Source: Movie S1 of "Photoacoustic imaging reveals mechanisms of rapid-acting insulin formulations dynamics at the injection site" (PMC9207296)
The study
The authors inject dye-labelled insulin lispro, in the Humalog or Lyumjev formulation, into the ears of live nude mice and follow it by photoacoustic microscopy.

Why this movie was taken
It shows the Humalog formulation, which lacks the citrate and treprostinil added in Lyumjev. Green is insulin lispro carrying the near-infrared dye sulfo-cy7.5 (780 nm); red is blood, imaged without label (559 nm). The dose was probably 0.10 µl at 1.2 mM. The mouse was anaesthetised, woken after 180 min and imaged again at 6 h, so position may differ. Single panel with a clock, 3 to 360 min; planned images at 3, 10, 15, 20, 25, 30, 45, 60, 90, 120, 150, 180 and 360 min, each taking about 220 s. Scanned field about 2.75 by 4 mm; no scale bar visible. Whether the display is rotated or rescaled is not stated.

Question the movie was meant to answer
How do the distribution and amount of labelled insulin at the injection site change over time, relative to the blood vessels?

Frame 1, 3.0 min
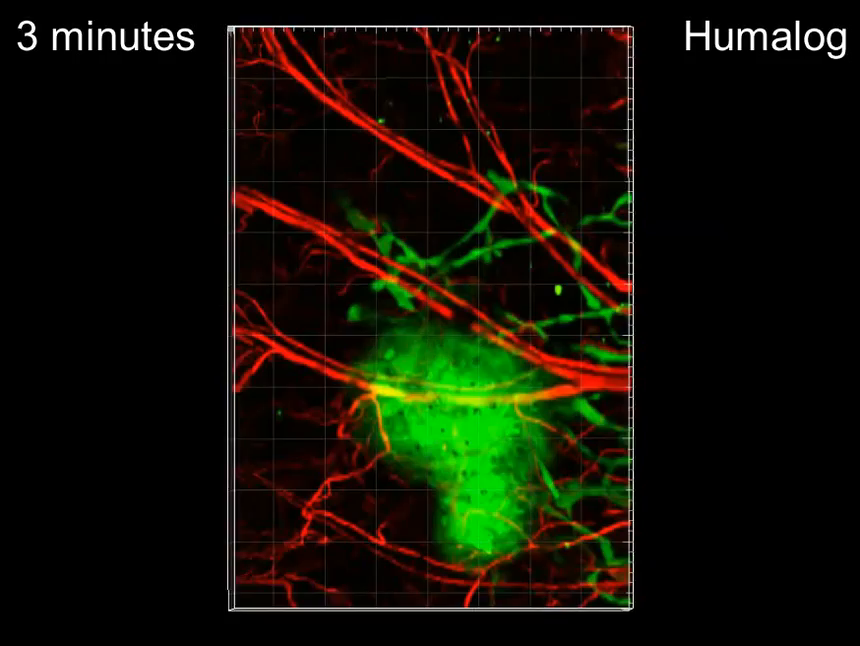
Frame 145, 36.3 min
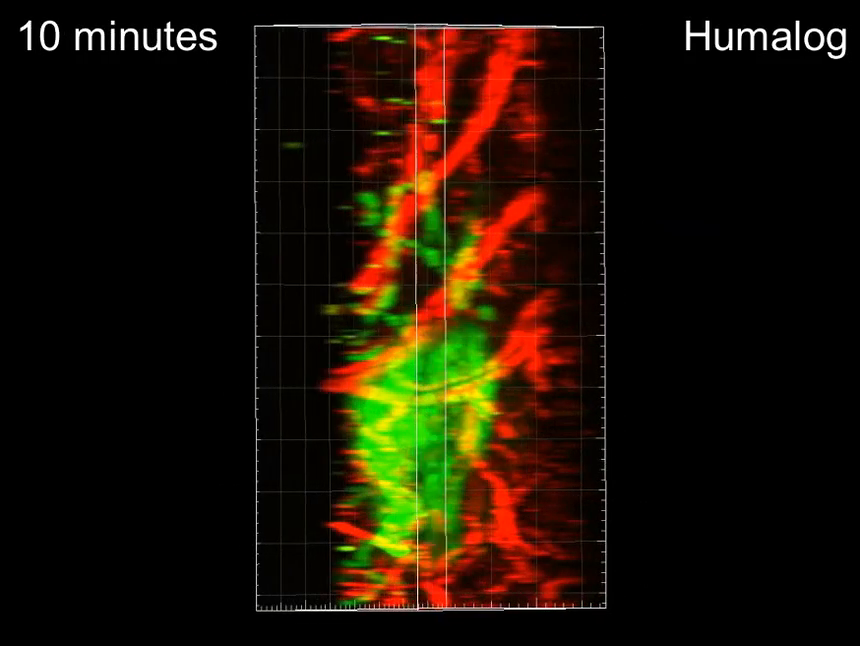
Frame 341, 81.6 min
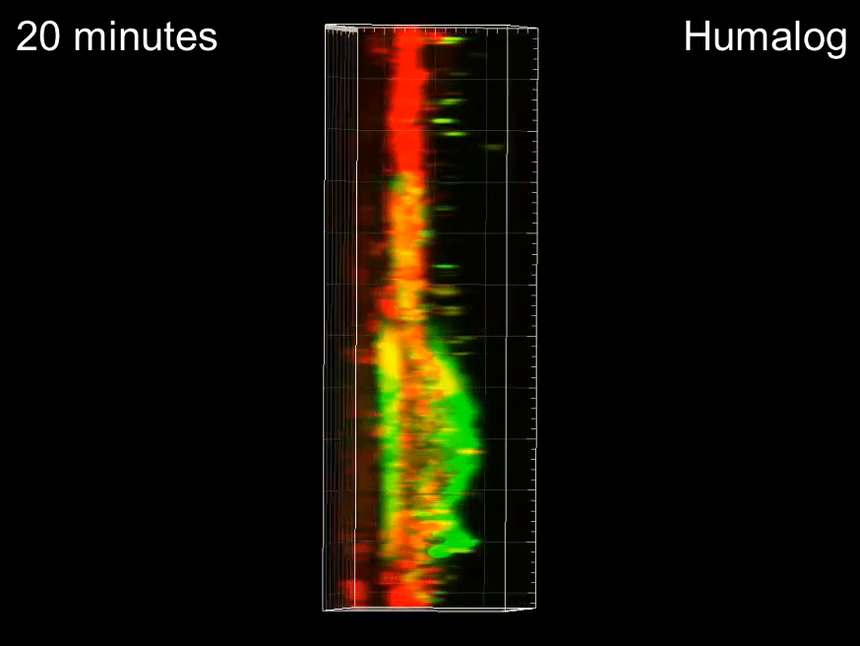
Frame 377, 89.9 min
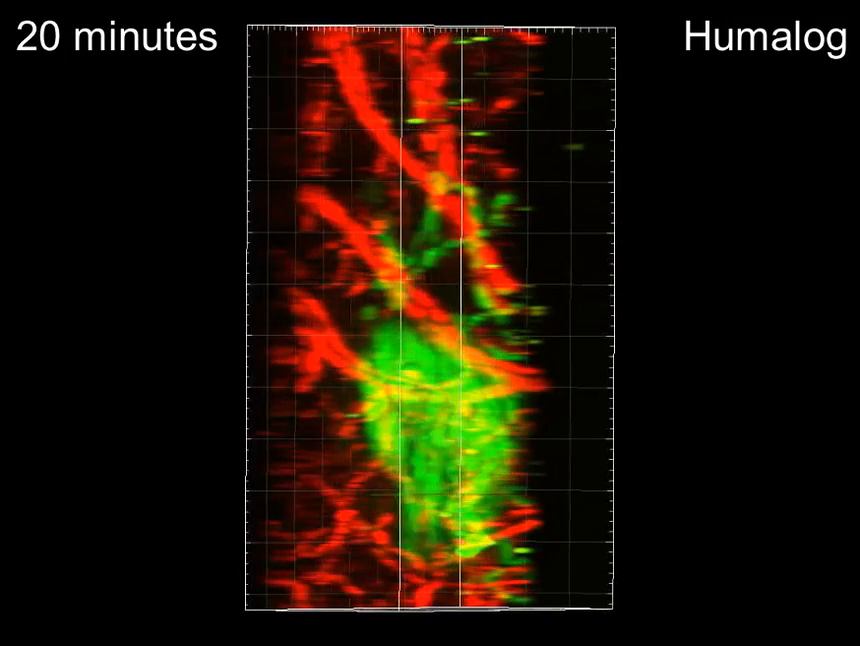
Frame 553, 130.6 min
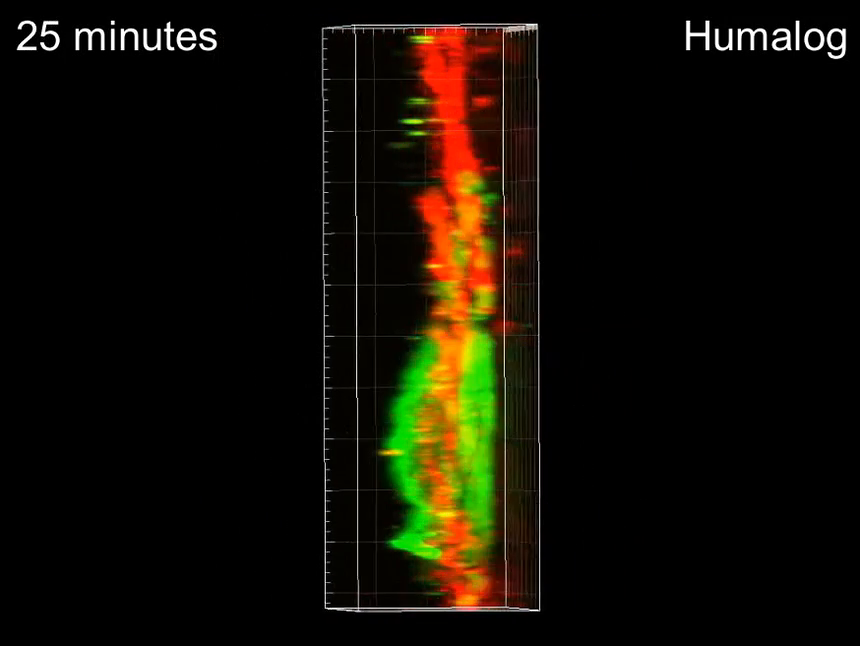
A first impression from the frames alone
Dye-filled channels empty long before the depot and break into separate segments. Seen: the channels form a continuous branching network at 3 min, fade at every later time, are discontinuous from about 120 min and are gone at 360 min, while the depot stays bright to 180 min. They carry no haemoglobin signal. Inference: injection pressure filled initial lymphatics once, and the depot did not refill them. Lispro then left by flow or through the walls. A small protein could cross the walls more easily than the antibody that persisted in mouse ear lymphatics under anaesthesia (cited in the notes). The late segments, with one near the field edge among the brightest, could be compartments between valves or stagnant stretches.

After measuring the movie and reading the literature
Insulin-filled ear channels fade unevenly, not clearly early
In one mouse ear, insulin pushed into probable lymph vessels faded at very different speeds from place to place, but on average about as fast as published counts from other mice say insulin leaves such injection sites, so the impression that the vessels empty first may be a display effect.

The decisive test is missing: raw volumes of channel and depot from the same mouse. The movie is a rendering of one animal, so the rate comparison below is an inference.

The first reader saw green, blood-free channels empty long before the insulin depot and break into pieces. Fading and break-up are real. "Long before the depot" is not shown.

After alignment, summed channel signal falls to 0.49 of its 3 min value at 60 min, 0.34 at 120, 0.22 at 180 and 0.04 at 360. Of 17 pieces, 14 fall at every step to 180 min and 16 are nearly gone at 360 min. Their half-times differ widely, 15 to 185 min: 9 are faster and 8 slower than the paper's 56.9 min for the whole site. Gaps appear by 60-90 min, mostly where channels were already dim.

The depot looks constant face-on (0.98-1.06 to 180 min). Near edge-on its outer layer fades and green-dominant pixels halve, though total edge-on green falls only to about 0.69, which leaves room for the first reader. The paper's totals, from other mice at a lower dose, fall to about 0.47, 0.23 and 0.16 at 60, 120 and 180 min, similar to the channel average. An unknown display curve could move my 60 min value between 0.26 and 0.67. Rising display background cannot cause fading, and no bleaching was reported.

Cause is untested. The authors already state that injection pressure filled lymphatics at once. Overall, loss does not depend on distance from the depot, and some stretches keep their dye, which suits stagnant lymph with escape through the walls; isolated lymphatics leak more to small solutes. Against gradual leakage alone, 4 of 17 pieces lose over half their signal in a single interval. The sharpest, beside the lower lobe, goes from 0.46 to 0.10 between 120 and 150 min while neighbouring blood vessels barely change. Flow is the simplest reading, not a demonstrated one. Valves are not resolved.

The nearest work is the same laboratory's antibody study: lymphatics kept filling for three hours under anaesthesia and were clear after waking. What is left here is that insulin-filled channels fade during anaesthesia, as expected for a smaller molecule, in one mouse. The Lyumjev movie shows no comparable channels, so nothing repeats. A large co-injected tracer would separate flow from leakage.

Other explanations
1. Channels truly empty before the depot (first reader). For: depot green is flat face-on to 180 min and falls less edge-on than the channels do; 9 of 17 pieces halve faster than 56.9 min. Against: 8 of 17 halve more slowly; published totals fall similarly. About 25%.

2. Wash-out by flow as the main route. For: 4 of 17 pieces drop abruptly; slight outward order in branch E. Against: no overall relation to depot distance; several bright stretches stay for three hours. About 20%.

3. Loss through the walls as the main route. For: 13 of 17 pieces have no abrupt loss; isolated mouse collecting lymphatics are more permeable to smaller solutes. Against: no clear halo beyond the background rise, though diffusion could hide it; the abrupt drops. About 25%.

4. Bleaching, gain, depth or drift. Under 10% for the fading: reported photostability, wrong sign of the display change, good alignment. For the 120-150 min losses, red vessels nearby changed only from 96 to 93, which argues against gross defocus; a change limited to 780 nm light or to depth is not excluded. Rising haze beside E (37 to 43) slightly exaggerates its drop, but raw green also fell from 76 to 50.

5. Valve-bounded compartments. For: gaps form where the channel was already dim. Against: those dips may be narrowings or crossings; no valve is resolved. Cannot tell.

6. Not lymphatics. For: no marker. Against: branching form, little blood signal, absent before injection in Fig. 2A, authors' identification. About 5%.

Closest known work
NEAREST: PMC9534965 (opened, passages). Same laboratory, ear, dye and anaesthetic schedule with a ~147 kDa antibody: lymphatics kept taking up dye and new ones appeared over 3 h; none remained at 6 h, or at 90 min after 30 min awake, attributed to movement. It also says small dyes (Evans blue, ICG) clear in under 30-60 min. Left as new here: a small insulin's channels fade while the mouse is still anaesthetised, piece by piece at different rates, in one mouse.

PMC9207296 (source, opened): same data and pressure filling; no channel kinetics.

PMC8491776 (opened, passages): isolated mouse collecting lymphatics are more permeable to smaller solutes; not living ear, not insulin.

PMC10704085 (opened, passages): antibody spot area grows 10-15% in 60 min against 50-60% for lispro.

PMC5093203 (opened, passages): 88% of a PEG-enlarged lispro dose collected in sheep lymph.

PMC8654485 (opened, passages): small dye to target venous clearance, 40 kDa tracer to target lymphatic clearance.

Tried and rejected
- Loss running outward from the depot as a rule: rejected (rho = -0.0003); weak exception in branch E (near fifth 0.32, far fifth 0.96 at 90 min).
- Persistence by width, starting brightness or distance from the right field edge: weak relations only (rho 0.08, 0.12, -0.24).
- Every channel decaying like the site total: rejected; half-times 15-185 min.
- Branch E as the only abrupt loss: rejected; 4 of 17 pieces lose over half in one interval.
- Dye halo beside upper channels: none clear.
- Bright specks as a brightness standard: they vary individually (228, 68, 201), so unusable.
- Branch E loss as rotation or gross defocus: not supported.
- Leaving out pieces near depot or field edge: 60 min value 0.48 and 0.43.
- A border line contaminated the first skeleton; removed before the summed and piece counts.

